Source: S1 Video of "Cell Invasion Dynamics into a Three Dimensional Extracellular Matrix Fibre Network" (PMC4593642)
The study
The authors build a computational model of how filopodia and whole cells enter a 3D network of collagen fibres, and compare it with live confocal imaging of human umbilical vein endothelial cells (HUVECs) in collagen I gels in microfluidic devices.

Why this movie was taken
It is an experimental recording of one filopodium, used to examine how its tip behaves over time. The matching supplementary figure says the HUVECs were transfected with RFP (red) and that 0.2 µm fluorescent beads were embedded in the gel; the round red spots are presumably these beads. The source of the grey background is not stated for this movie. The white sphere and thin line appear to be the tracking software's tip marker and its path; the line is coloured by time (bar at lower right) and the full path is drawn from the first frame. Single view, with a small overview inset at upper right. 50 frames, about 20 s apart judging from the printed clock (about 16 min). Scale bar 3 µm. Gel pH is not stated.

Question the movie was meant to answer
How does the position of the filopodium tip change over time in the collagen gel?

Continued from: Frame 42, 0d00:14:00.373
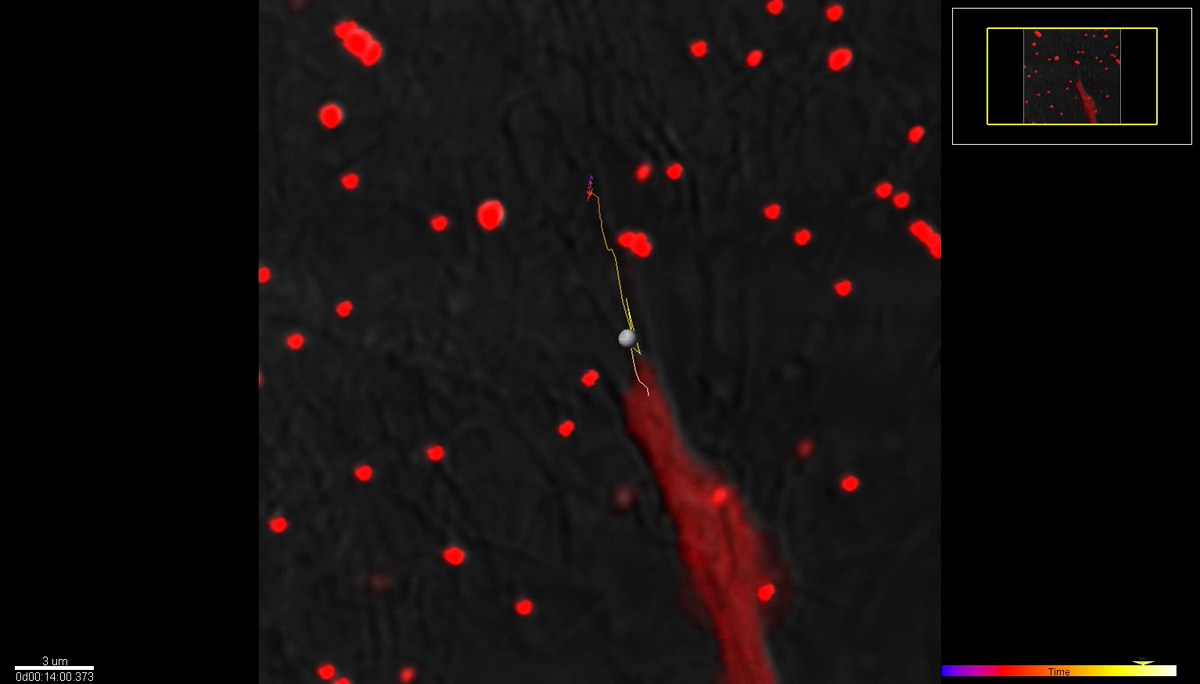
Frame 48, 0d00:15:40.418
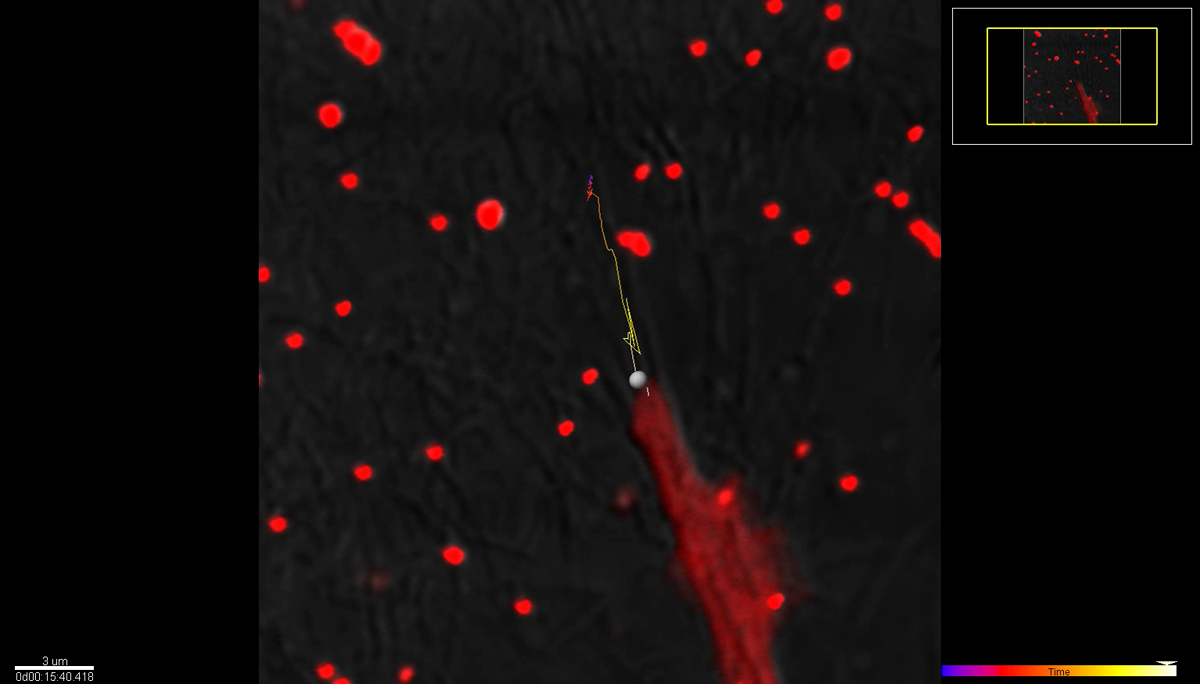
The endothelial cell pauses its withdrawal, then gives up the faint process ahead of its thick front. The tracked tip edges forward about 0.2 µm by 14 min 20 s and holds until 14 min 40 s, when a short, dim RFP extension again precedes the front. The tip then falls back about 1.8 µm, fastest between 15 min and 15 min 20 s. The RFP-rich front loses only about 1 µm, so the tip marker now nearly meets it. This supports a thin, short-lived probe, or a retraction fibre, that has been let go or reabsorbed.

Nearer the cell body, the cell spreads a thin, dim sheet outward and tipward until 15 min 20 s. In the next 20 s the sheet becomes ragged and shorter, while a small pointed process appears beside the bright punctum. Local actin-driven exploration therefore continues during overall retraction.

The bead touching the sheet moves about 0.5 µm, mainly toward the cell body and partly outward, while distant beads stay put. The bead-like punctum on the same flank also moves outward by about 0.3 µm. Their shared outward shift suggests that the earlier inward pull on this side is easing, or that the sheet is pushing them aside; rearward actin flow may be dragging the rear bead at the same time.

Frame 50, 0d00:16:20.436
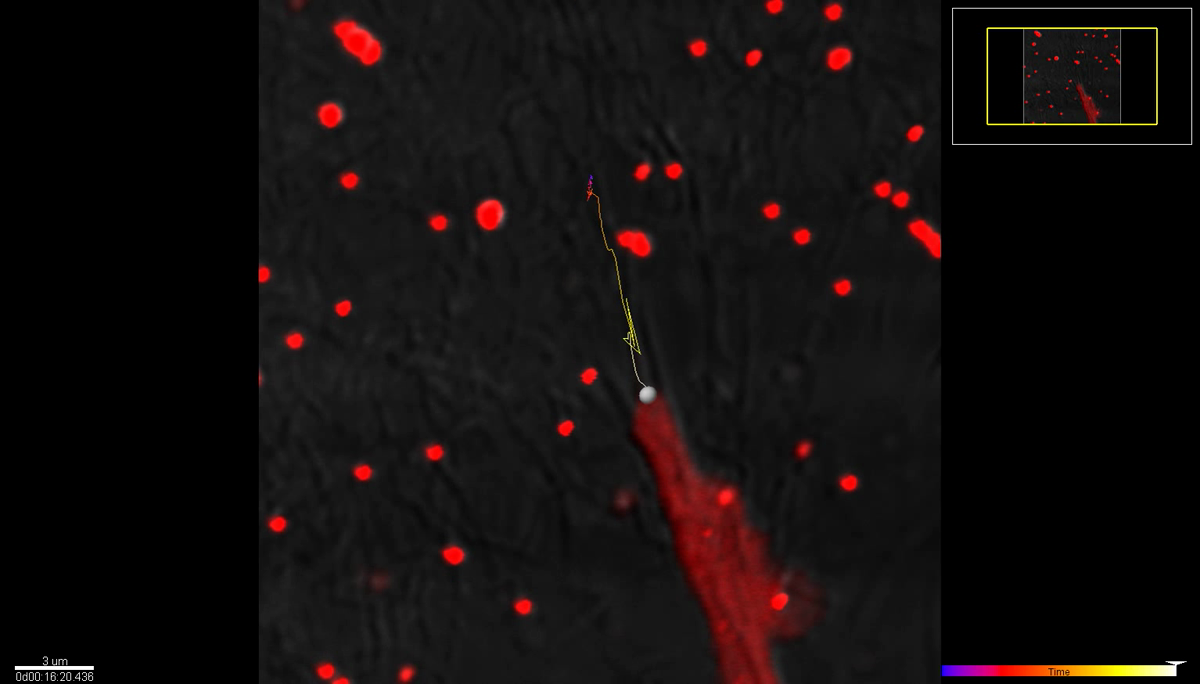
The endothelial cell goes on withdrawing its front and continues to remodel its flanks closer to the cell body. The tracked tip slips back about 0.7 µm and sideways onto the RFP-rich front, which itself retreats about 0.5 µm. The two now move nearly together, so no faint process remains ahead and the thick shaft is still shortening, at roughly 0.01 µm/s, far slower than the earlier fast slip.

The ragged sheet and the pointed process beside the punctum draw in, and the opposite flank loses its fringe. By 16 min 20 s, a dim, rounded lobe reaches about 1.5 µm outward past the rear bead. Its smooth outline suits a pressure-driven bleb at least as well as an actin-driven lamellipodium. The bead shifts only about 0.15 µm outward, so the lobe probably spreads around or over it with little force.

Overall, the tip ends about 8.7 µm behind its start: roughly eight minutes of near-stall, then stepwise retraction that has not clearly stopped, while protrusive activity continues farther back.

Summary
This endothelial cell holds a thick, RFP-filled protrusion in collagen, then withdraws it while its flanks keep making new protrusions. In such extensions, actin polymerisation generally pushes the tip outward, while rearward actin flow and myosin II pull it back through integrin adhesions. None of these is labelled here, so the mechanism is inferred.

Until about 8 min 20 s the tip nearly stalls, slipping back only about 0.9 µm overall, while flaps mid-shaft appear and collapse within tens of seconds. From about 6 min 20 s the front thins to a slender neck, probably as cytoplasm drains rearward while the tip stays held. Stepwise retraction follows, leading to a fast slip of about 2.6 µm between 11 min and 11 min 40 s, probably when a last anchorage fails. From about 11 min the rear flank swells and spreads. Near 12 min 20 s and again near 14 min 40 s a faint, short process precedes the thick front, probably a brief probe; by 16 min 20 s none remains and the front is still slowly withdrawing.

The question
The tip does not advance overall. It ends about 8.7 µm behind its start after a near-stall with jitter of a few tenths of a micrometre (20 s to 8 min 20 s), stop-start retraction (8 min 20 s to 11 min), a rapid slip at roughly 0.07 µm/s (to 11 min 40 s), and irregular movement followed by further withdrawal to 16 min 20 s.

The movie answers clearly for the overall course, shown by the 20 s, 8 min, 14 min and 16 min 20 s frames. Focus drift cannot explain it: dim beads that fade early regain their starting brightness near 12 min, when the front is already about 7 µm back. It answers only partly for fine dynamics: the forward jump near 12 min 20 s follows a faint process only part of which is visible. One protrusion, without adhesion or force markers, cannot establish typical behaviour or cause.

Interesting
First, the front thins about two minutes before the tip retreats. Withdrawal may begin in the shaft while the tip is anchored. I am moderately confident: dim beads keep steady brightness then, which argues against gel-wide focus drift, though local tilting of the protrusion could mimic it. Fast volumetric imaging with a membrane marker and labelled paxillin would test this.

Second, the rear flap grows before the fastest slip and persists as the front withdraws. Actin assembly may shift rearward, or displaced cytoplasm may inflate the flank. The timing is fairly secure, the cause is not, and part of the later brightening is a focus change. LifeAct with a Rac sensor, plus Arp2/3 or myosin inhibition, could separate these; the smooth final lobe, possibly a bleb, should initially lack cortical actin.

Third, matrix movement is local and differs along the protrusion. The bead pair beside the tip shows no detectable recoil as the tip passes. The rear bead is drawn about 0.6 µm toward the shaft between about 3 and 14 min, mostly before the flap touches it, then moves about 0.4 µm outward and 0.5 µm toward the cell body. A bead mid-shaft moves about 0.2 µm toward the cell body as the retracting front draws level with it. Coupling may be weak at the tip and stronger along the flanks. In another endothelial sprout, beads moved toward a protrusion during its main retraction, read as active contraction (PMC6946139). I am confident in the displacements but not in their cause, since direct contact could also push beads; 3D traction microscopy with imaged fibres and integrin blocking would test it.

